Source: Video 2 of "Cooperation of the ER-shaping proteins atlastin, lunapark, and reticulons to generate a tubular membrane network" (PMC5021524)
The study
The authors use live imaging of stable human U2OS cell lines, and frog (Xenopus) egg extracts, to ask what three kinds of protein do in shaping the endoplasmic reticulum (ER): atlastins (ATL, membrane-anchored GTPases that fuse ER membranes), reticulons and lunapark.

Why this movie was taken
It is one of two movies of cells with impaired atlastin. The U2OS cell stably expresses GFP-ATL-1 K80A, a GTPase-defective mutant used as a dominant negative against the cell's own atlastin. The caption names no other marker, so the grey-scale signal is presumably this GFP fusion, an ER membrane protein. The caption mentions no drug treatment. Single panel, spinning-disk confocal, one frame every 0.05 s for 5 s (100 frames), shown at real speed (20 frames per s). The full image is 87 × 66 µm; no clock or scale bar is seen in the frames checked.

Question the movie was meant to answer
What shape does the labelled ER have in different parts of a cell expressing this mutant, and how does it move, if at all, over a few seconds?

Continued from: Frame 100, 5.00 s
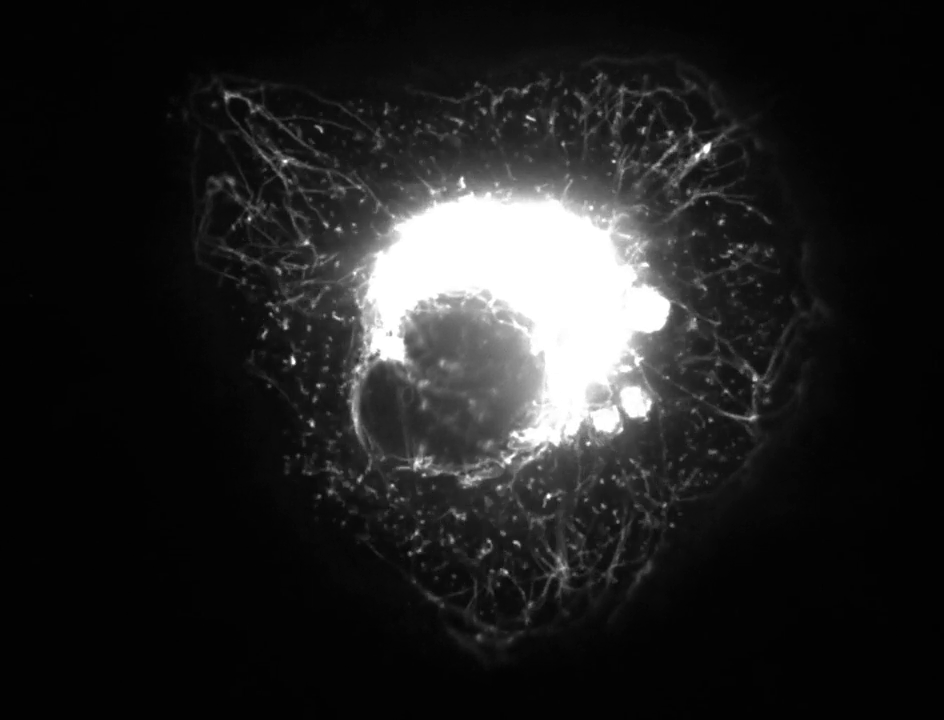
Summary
The ER is normally a single network, which atlastin helps maintain by using GTP to fuse tubules. In this cell, expressing GTPase-defective GFP-ATL-1 K80A, the labelled ER is already divided at 0.00 s. Sparsely branched tubules, star-like foci and a few coarse polygons occupy the corners, short pieces and puncta fill much of the cytoplasm between them, and a saturated mass lies beside the nucleus. By 0.25 s the small pieces have rearranged in unrelated directions, and they keep doing so to 5.00 s without net drift, probably by diffusion. The foci and long tubules bend but hold their places, probably attached to unlabelled microtubules. A strand about 10 µm long beside the nucleus fades and returns along one course (0.66, 1.62 and 4.95 s), so it probably leaves the optical section rather than breaks. One lasting change occurs among held tubules: an arm at a junction by the nuclear rim shortens between about 0.7 and 1.4 s and does not return, and from about 2.0 s the bridging tubule there reaches the neighbouring strand. This is probably a sliding junction, not proof of fusion. A few compact pieces move less than their neighbours (1.7–2.3 and 3.7–4.2 s). Loose pieces met, as at 0.25 s, but I identified no lasting join between them, and the fragments were never seen forming.

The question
The movie answers this partly. Shape and motion outside the perinuclear mass are clear: sparse tubules bend around steady foci, while short rods and puncta wander and tumble between them. The frame at 0.00 s shows the shapes, and comparison with 1.06, 2.27, 4.24 and 5.00 s shows fixed foci, shifting by no more than about 0.2 µm, among rearranged pieces. The fragments' apparent diffusion coefficient is around 1–2 µm²/s, an upper estimate because tumbling and focus loss also change their pattern. ER form inside the mass is hidden by saturation, and some pieces may be visible parts of longer tubules. The independent motion supports fragmentation but does not prove loss of luminal continuity. Another cell expressing the same mutant (Video 1 of the study) also combines fast-moving fragments, steady tubules at its edges and a saturated mass. Without a control cell, neither movie can attribute this to atlastin inhibition, and five seconds cannot measure fusion.

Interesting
1. The perinuclear mass and the round, label-rich bodies beside it, about 3–4 µm across, may be stacked or whorled ER. Weak self-association of GFP has been proposed to stack overexpressed ER membrane proteins, although calnexin stacks form even with a monomeric tag (PMC2737311). My confidence is low because of saturation. Electron microscopy, lower exposure and monomeric GFP would test this.

2. Several label-poor spaces in this region fill in steadily, most of them by about 3 s, and haze over the nucleus rises by about a quarter while peripheral ER loses roughly half its contrast, probably by bleaching. Vacuoles or membrane may be shifting, but slight focus drift is equally plausible. My confidence in a biological change is low. Fast z-stacks with lysosomal and luminal markers would help.

3. The star-like foci barely move while their arms bend, so attachment may preserve local ER where the network is lost. I am fairly sure they are stable, but unsure what holds them. Microtubule and plasma-membrane contact-site markers, followed by nocodazole, could identify the anchor; photobleaching a luminal marker would test whether the arms are connected.

